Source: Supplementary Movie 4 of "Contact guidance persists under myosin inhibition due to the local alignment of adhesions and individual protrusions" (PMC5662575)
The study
The authors film cultured human cells on fibrous 2D scaffolds and in 3D collagen, with and without drugs against non-muscle myosin II activity, and ask how cells respond to the direction of the fibers.

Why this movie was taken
It is the drug-treated counterpart of a control movie. HT-1080 human fibrosarcoma cells were seeded on fibronectin-coated, aligned electrospun polycaprolactone fibers (about 700 nm in diameter) in 20 µM Y-27632 (Rho kinase inhibitor) and 10 µM ML-7 (myosin light chain kinase inhibitor). Green: EGFP-paxillin, an adhesion protein. Magenta: Ruby-Lifeact, an actin marker. Blue: the fibers, imaged by reflectance. Single panel; each frame is a maximum projection of a confocal z-stack. The methods give one stack every 2 min for this kind of movie, with imaging begun within about 20 min of seeding; 10 frames would span about 18 min. No clock or scale bar is visible in the frames seen.

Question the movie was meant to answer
With myosin II activity inhibited, where does the cell form protrusions and adhesions relative to the fibers, and what becomes of them over time?

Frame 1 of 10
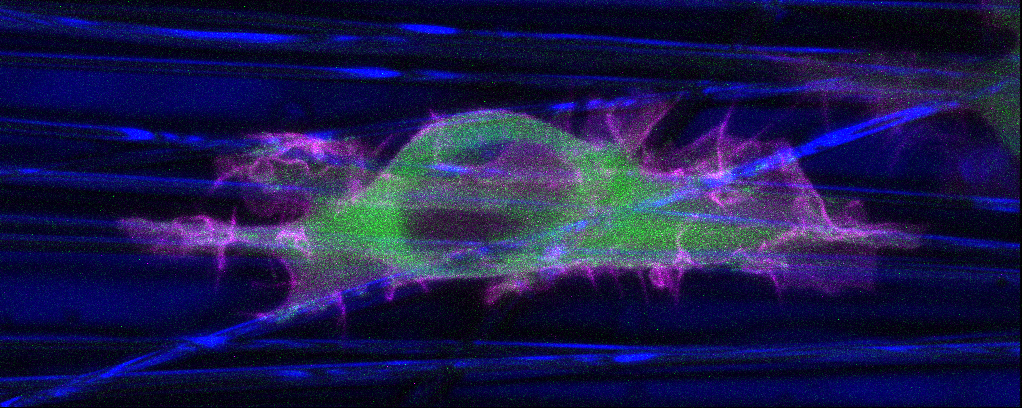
This HT-1080 fibrosarcoma cell is spreading on fibronectin-coated fibers with its contractile machinery suppressed. Normally, Arp2/3- and formin-driven actin polymerization pushes out lamellipodia and filopodia, integrins bind fibronectin, and paxillin joins the nascent adhesions beneath. Rho kinase and myosin light chain kinase activate myosin II, whose pull on actin helps adhesions mature and drags back poorly anchored protrusions. A fiber under 1 µm wide offers a long track for adhesion along its axis but little room across it, so tension could favor protrusions that follow the fiber. Y-27632 and ML-7 together test whether that selection needs myosin II.

The cell is already elongated along the fibers, nearly four times longer than broad, so strong alignment exists despite the drugs. It also protrudes sideways: thin actin sheets and spikes leave both flanks, and a fan-shaped one reaches across a gap toward the neighboring fiber. Paxillin is mostly diffuse in the thick cell body and dimmer over what is probably the nucleus. The clearest adhesion is a short paxillin streak where one corner of the cell grips an oblique fiber, so a fiber off the main axis can also hold the cell. In other cells, either kinase inhibitor leaves adhesions small and dim (PMC12386929). A dimly labeled neighbor already spreads a thin lamella beyond the far axial end. Whether the lateral protrusions persist cannot be judged from one frame.

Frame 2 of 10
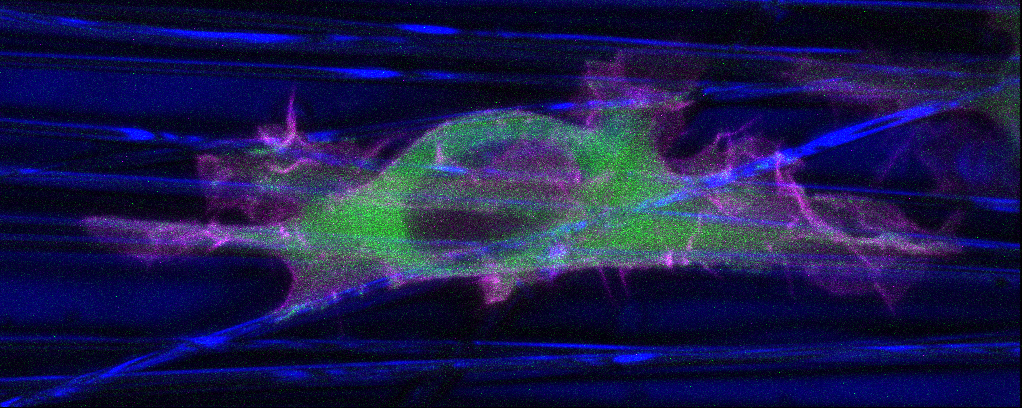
The cell keeps extending sideways as well as lengthwise, and one lateral protrusion has gained a foothold. In roughly 2 min, the fan on the upper flank advanced across the gap and past the neighboring fiber. Lifeact brightens where it crosses, with a few faint paxillin spots, so integrins are probably engaging fibronectin there. Paxillin-rich cytoplasm has moved into the fan's base, turning a thin actin sheet into a thicker arm of the cell body. Arp2/3-driven polymerization can push such a sheet without myosin II; with little contraction to pull it back, weak new adhesions may be enough to hold it.

Both ends also crept outward along the fibers, so axial growth continues. Other lateral structures are less stable: several spikes on the lower flank shortened or vanished, and actin ridges near both ends rearranged, probably ruffles folding where sheets lack support. Protrusions can therefore still be lost under the drugs, perhaps through actin disassembly or residual myosin activity.

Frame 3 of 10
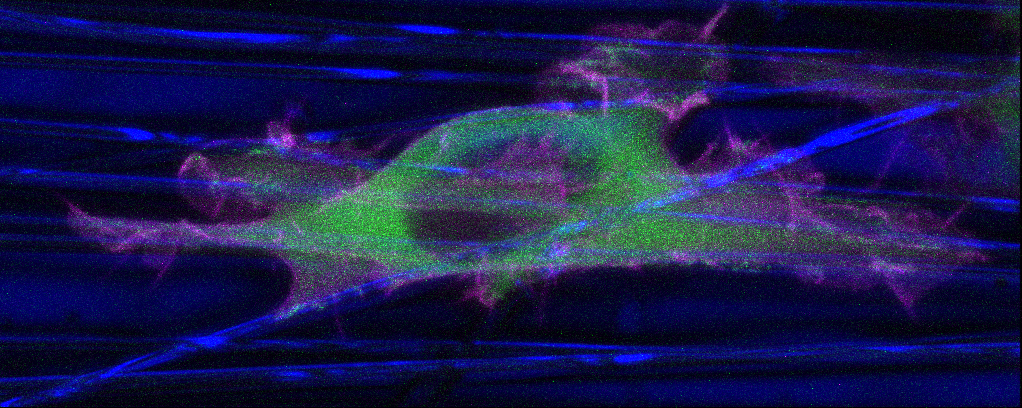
The lateral arm is becoming an established part of the cell, spanning several fibers. Its fan has widened both ways along the fibers and pushed on to the next one, with a spike reaching beyond. Paxillin-containing cytoplasm has followed: the cell body now fills the gap up to the first neighboring fiber, and faint paxillin signal appears inside the fan, some of it in streaks near its outer fibers. These could be small adhesions, but thicker cytoplasm would look similar. Widening on reaching new fibers suggests that each offers fresh fibronectin from which Arp2/3-driven sheets can spread, with too little myosin pull to haul the arm back.

Lifeact ridges inside the fan and at its corner are probably folds or ruffles where the sheet is poorly attached. Elsewhere, the tall spike on the other upper lobe shortened while the lobe itself persisted, and a small lower-flank protrusion gained paxillin. Spikes thus turn over faster than the sheets bearing them. The axial ends changed only modestly.

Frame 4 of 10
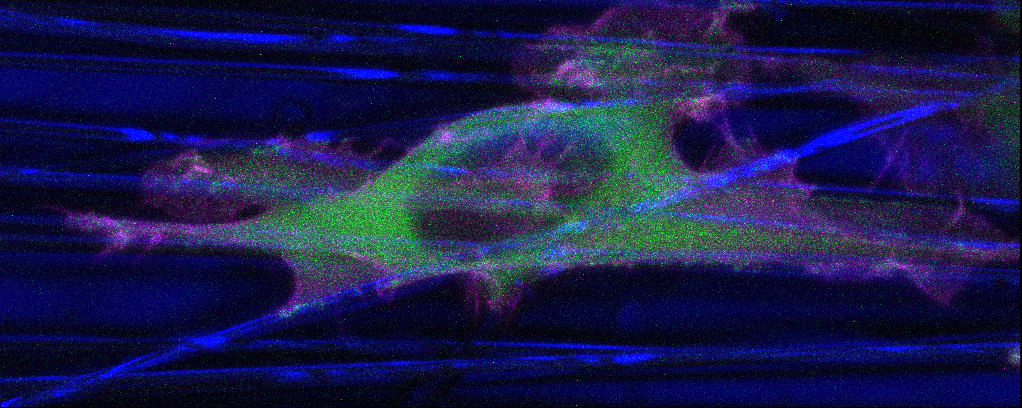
The cell is strengthening its sideways reach and beginning to link protrusions that started separately. The upper fan has spread again, with its Lifeact edge now past the next fiber and more paxillin-containing cytoplasm behind it. The long actin ridge across its base has collapsed into a compact patch while the sheet around it kept growing, which supports a transient fold or ruffle rather than a load-bearing cable. Thin Lifeact strands now span the gap between the fan's corner and the axial extension, partly enclosing a bare space; probably spikes from the two sides met there, or a ruffle was left stretched between them. The fan's front and the far axial sheet have also come up against the thin lamella of the dim neighboring cell, so changes on that side may reflect contact as well as fiber support.

The upper lobe at the opposite end advanced along its fibers and filled with diffuse paxillin, and the small lower-flank protrusion lengthened and grew several spikes. Axial and lateral growth thus proceed together, as expected if polymerization continues with little myosin pull to select one direction. No large paxillin plaques are evident, so the advance seems not to require obvious mature adhesions.

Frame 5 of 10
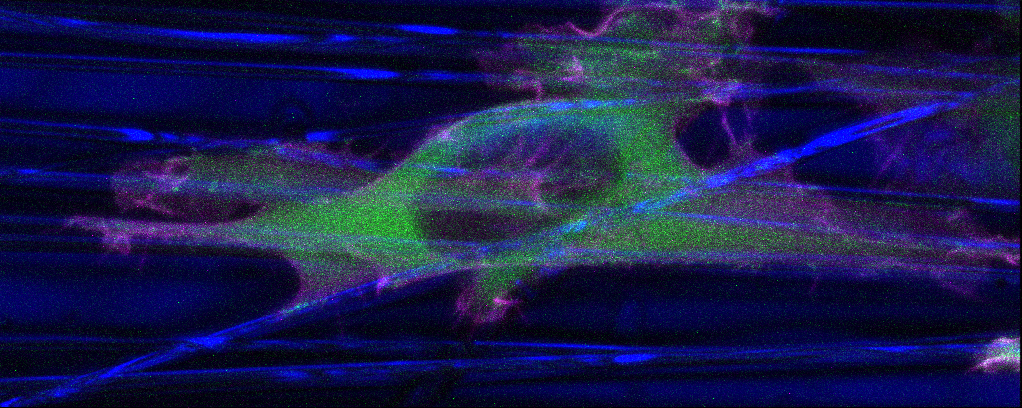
The sideways reach keeps growing where fibers support it, while a sheet without a foothold is withdrawing. The upper fan has crossed still more of the fiber array and widened toward the cell's opposite end, and paxillin-containing cytoplasm has followed. A paxillin streak inside the fan lies along a fiber and has kept almost the same place for about 4 min while the margin moved on, so it is probably a small elongated adhesion. Nearer the edge, the Lifeact-rich margin is ragged and folded, as expected if Arp2/3-driven polymerization outpaces attachment and the loose edge ruffles. By contrast, the triangular sheet near the far axial end, whose tip hung in a bare gap, has dimmed and pulled back toward the fibers. Local anchorage thus probably decides which protrusions last; membrane tension and actin disassembly could retract an unanchored sheet even with little myosin activity.

The small lower-flank protrusion has traded long spikes for a thicker, paxillin-containing stub with an actin-rich tip. The upper lobe at the opposite end crept farther along its fibers. A bright Lifeact- and paxillin-containing edge, a mere speck 2 min earlier, is advancing beyond the lower flank and probably belongs to another cell.

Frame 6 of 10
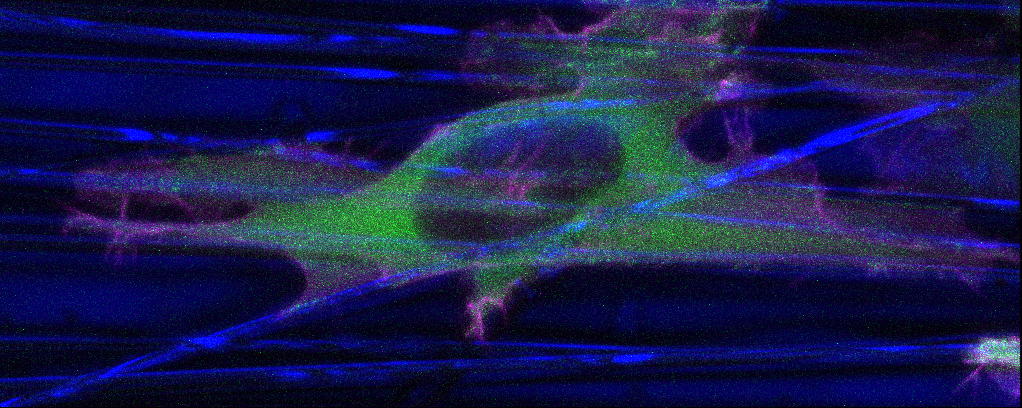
The lobe at the end opposite the fan is advancing along its fiber, apparently over small adhesions that stay put. Its front moved outward while the curled Lifeact ruffle behind it flattened, so actin that had been folding upward now probably lies in a spread sheet. Two faint paxillin spots on that fiber kept their positions as the edge moved past, as expected of substrate-bound adhesions rather than drifting cytoplasm. They remain small, consistent with weak myosin II tension limiting maturation.

The cell also continues to probe across gaps. A new thin Lifeact strand links this lobe to the neighboring axial process, from which spikes now extend sideways, and the lower-flank stub has stretched into a narrow, branched, actin-rich arm whose tip nears the next fiber. Whether it attaches is not yet clear. The large lateral fan has spread farther along its fibers with a smoother margin, and shows no wholesale retraction.

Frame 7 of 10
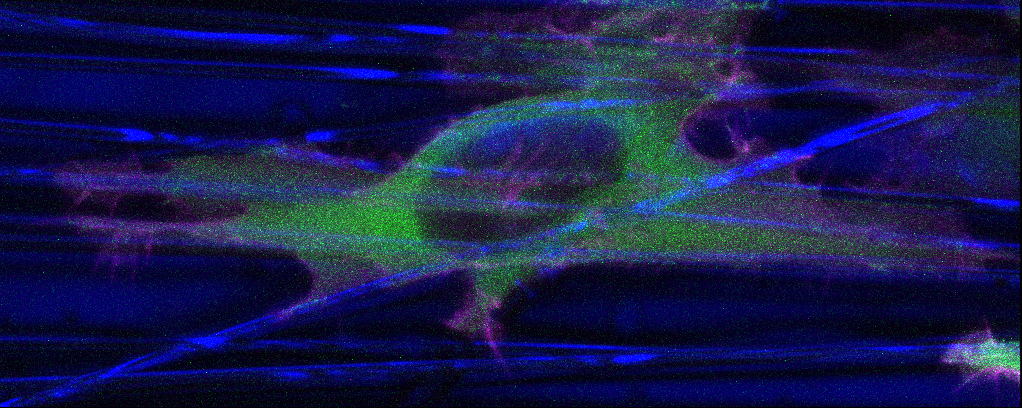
The lower-flank arm has now reached across its gap: one Lifeact spike extends past the next two fibers, while the branched tip behind it has filled into a small triangular sheet. A filopodium probably touched or overshot the fibers, and branched actin then spread between neighboring spikes. A faint paxillin spot marks the first crossing, so integrins may be starting to engage there, but firm adhesion is unproven.

Loss continues where support is poor. The sheet between the oblique fiber and the axial extension has drawn back into the corner where the fibers cross, its actin ridge gone and its new edge smoothly concave. That shape suggests membrane tension pulling on an edge pinned at its fiber contacts, which needs little myosin activity. The dim neighbor's lamella faces it across the same small gap, so an influence of that cell cannot be excluded.

Axial growth persists: the lobe opposite crept outward, and the process beside it sprouted more sideways spikes. The bright newcomer beyond the lower flank also advanced along its fiber while sending a spike sideways, so mixed axial and lateral probing is not peculiar to the first cell.

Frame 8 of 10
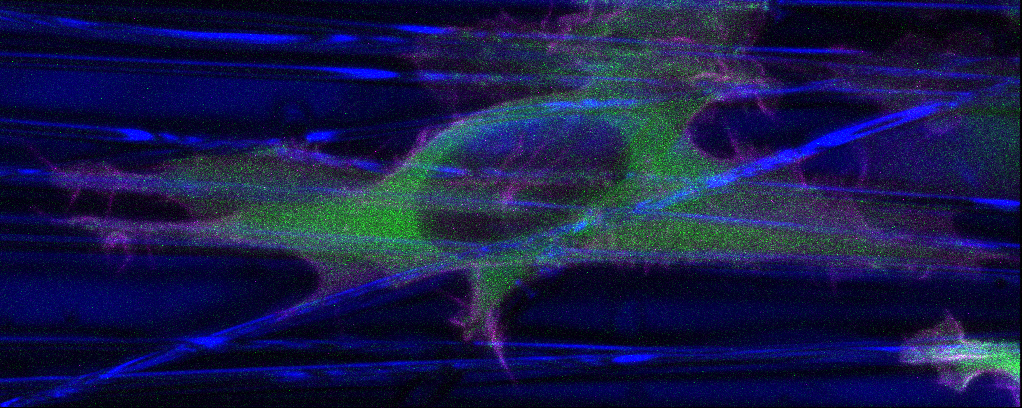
The cell is tightening its hold on one side while letting go of another off-axis fiber. The flank arm's triangular sheet has shrunk, leaving a thicker Lifeact spike that reaches slightly farther, but paxillin spots now mark its crossings of both fibers, one in the place of the fainter spot seen before. Small adhesions have therefore probably formed although the sheet was lost. On the oblique fiber, the paxillin streak at the cell's corner has faded by roughly a third and the concave edge beside it has receded, as expected if that adhesion is disassembling.

The fan has widened again along its fibers toward the opposite end; near its front, a paxillin spot on that side has kept its place while the edge moved on. At that end, thin strands still span the gap between the two axial processes, some spikes have shortened, and cytoplasm has filled in the base of the gap.

The bright newcomer is turning its sideways spike into a broad sheet while also advancing along its fiber; the spike probably acted as a scaffold around which Arp2/3-branched actin spread. A Lifeact-rich streak runs along the fibers inside this cell, probably an actin bundle or fold; paxillin is only slightly raised there, so an adhesion is unproven.

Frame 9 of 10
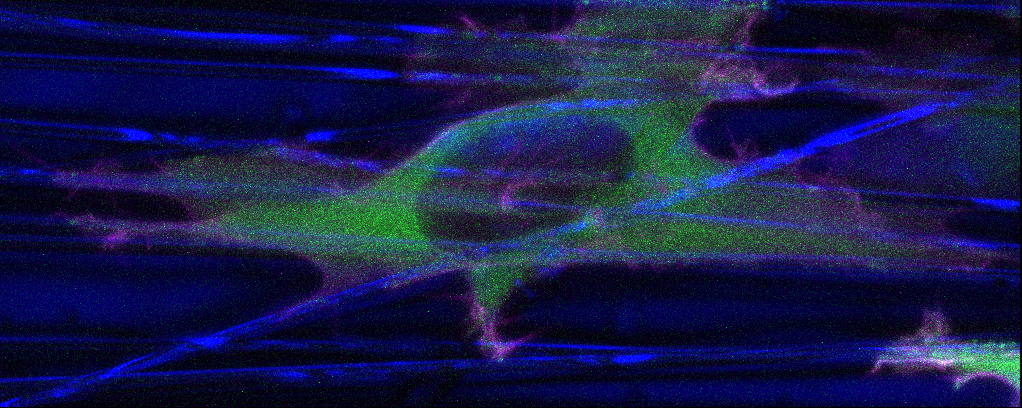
The flank arm has lost its overshoot but kept its contact: the spike that passed both fibers has pulled back to the second one, and Lifeact is now concentrated between the two crossings, with short side spikes. Paxillin spots at both crossings have stayed in place and brightened as the spike withdrew, so small substrate-bound adhesions probably stopped the tip there instead of letting it retreat across the gap.

The bright newcomer advanced along its fiber, while its sideways sheet narrowed into a taller, column-like protrusion, probably because the unsupported flank of the sheet withdrew. Its Lifeact-rich streak lengthened forward with the front, close to its former line, and now bends into the edge; an actin bundle along a faint fiber or a folded margin would both fit.

In the first cell, a curled ruffle grew at the fan's corner, and part of the fan's opposite margin withdrew while the stretch lying along the fibers crept on past paxillin spots that held still. The strands between the paired axial processes are mostly gone, as are lower spikes on the far axial extension, and the corner on the oblique fiber keeps losing paxillin. The dim neighbor's lamella has nearly closed its small gap with the far axial sheet. Margins are still remodeling quickly under the drugs, while the thick base of the lateral arm holds.

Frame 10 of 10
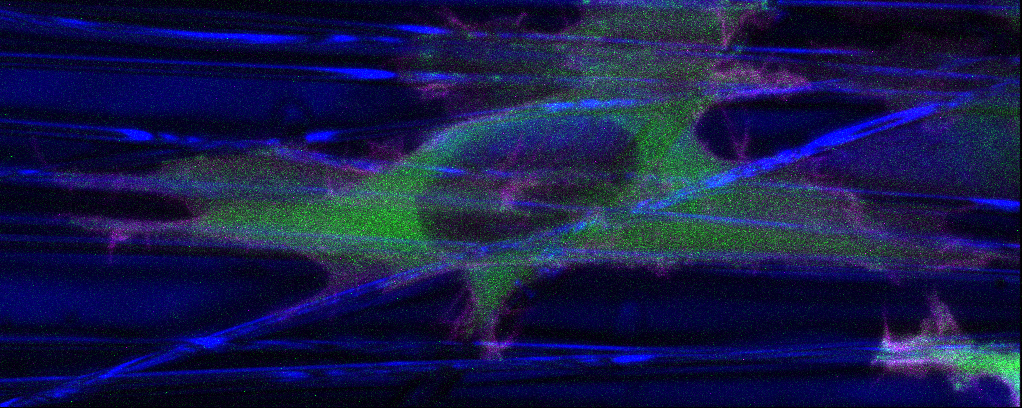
Both the first cell and the bright newcomer are still sending protrusions across the fibers at the end of the movie. The newcomer's front barely advanced; instead its sideways column widened into a taller, pointed sheet, and a new Lifeact spike rose from its front corner. Its Lifeact streak weakened but stayed on the same line, so a bundle lying along a faint fiber now seems likelier than a loose fold.

In the first cell, the curled ruffle at the fan's corner flattened and extended along its fiber, over the dim neighbor's lamella, while new spikes grew from the fan's opposite margin. The flank arm dimmed and fresh spikes left its sides, but paxillin spots at its two fiber crossings have not moved for about 4 min, so a small, lasting hold is likely. The corner on the oblique fiber has lost most of its paxillin streak, and its concave edge has drawn back further. The paired axial processes lost spikes and the lower one shortened slightly.

Over about 18 min, then, the cell stayed within a few degrees of the fibers yet became broader, because its lateral arm spanned several fibers and then widened mostly along them. The myosin-active control cell lengthened and narrowed instead, although it too kept one off-axis extension, along a crossing fiber and a long paxillin streak. Alignment thus does not need full myosin II activity; myosin may narrow the cell and enlarge its adhesions, but this is one cell of each kind.

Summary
A spreading cell pushes its membrane out by polymerizing actin, and integrin contacts with fibronectin hold what has been gained. Myosin II normally adds tension that matures adhesions and pulls back weak protrusions; here Y-27632 and ML-7 suppress it.

At the start (0 min) the cell was already nearly four times longer than broad along the fibers, with spikes and sheets on both flanks. By about 4 min the upper fan had crossed neighboring fibers and paxillin-containing cytoplasm was filling its base. By 10 min it was a thick arm spanning several fibers; it lasted to 18 min and widened mostly along them. The lobe at the opposite end advanced along its fibers until about 14 min. A lower-flank stub became a narrow arm that crossed the next two fibers at about 12 min and kept small paxillin spots there from 14 to 18 min. A corner held to an oblique fiber by a paxillin streak lost that streak and drew back. Sheets over gaps withdrew and spikes came and went. A dim neighbor, present from the start, met the fan and the far axial sheet by about 6 min. A bright third cell, first visible at about 6 min, also protruded both along and across fibers.

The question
With myosin II inhibited, the cell protrudes both along and across the fibers yet remains aligned, its long axis within a few degrees of the fiber direction. Off-axis protrusions survive where they reach more fibers: the fan grows from frame 1 through 6 and remains at frame 10, while the flank arm bridges its gap by frame 7 and holds. Spikes and poorly supported sheets retract.

Adhesions are small but visible on fibers. A streak inside the fan stays nearly in place from frame 3, a spot near its front from frame 6 while the edge advances past it, and the flank arm's spots from frame 8. Two spots in the axial lobe persist between frames 5 and 6. Diffuse cytoplasm hides others. The control cell carries paxillin streaks up to about a fifth of its length, against under a tenth here, fitting the small adhesions that Rho kinase or myosin light chain kinase inhibitors leave in other cells (PMC12386929). Persistent protrusions have been linked to stepwise adhesion along linear features (PMC8956187), which need not involve strong pull.

The control only partly supports a role for myosin in removing lateral protrusions. It narrowed while lengthening (length to breadth 2.3 to 3.1), whereas this cell broadened (about 3.8 to 2.4, with parts outside the field), but the control also kept an off-axis extension on a crossing fiber. In the companion low-magnification movies, drugged cells ended at least as elongated and aligned as controls. Inhibition may be incomplete: in another study myosin phosphorylation was still fairly high 30 min into Y-27632 (PMC12386929).

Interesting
First, spikes sometimes precede sheets and adhesions. The flank arm's spikes filled in by frame 7 and the newcomer's by frame 8; the arm's paxillin spots brightened as its spike pulled back. Filopodia may find fibers and template branched actin. Confidence is moderate; faster imaging with Arp2/3 or formin inhibition would test it.

Second, edges across gaps become smooth and concave between fiber contacts. At the oblique-fiber corner, the edge recedes as the paxillin streak fades to about a quarter of its starting strength relative to cytoplasm. Either adhesion loss releases the edge, or the retreating edge unloads the adhesion. Membrane tension or residual contractility could pull it; compare graded myosin inhibition with altered membrane tension. The gap beside the fan is a poorer example, since the neighbor's lamella borders it.

Third, the paxillin-poor region, probably the nucleus, lengthens along the fibers by about a quarter between frames 1 and 6 as the cell body spreads. Spreading might reshape the nucleus without much myosin pull: in spreading fibroblasts, nuclear flattening did not need actomyosin activity as long as spreading itself continued (PMC8730821). Confidence is low, since a projection lacks height and overlying cytoplasm may simply have thinned. A DNA label with side views of the stacks would settle it.

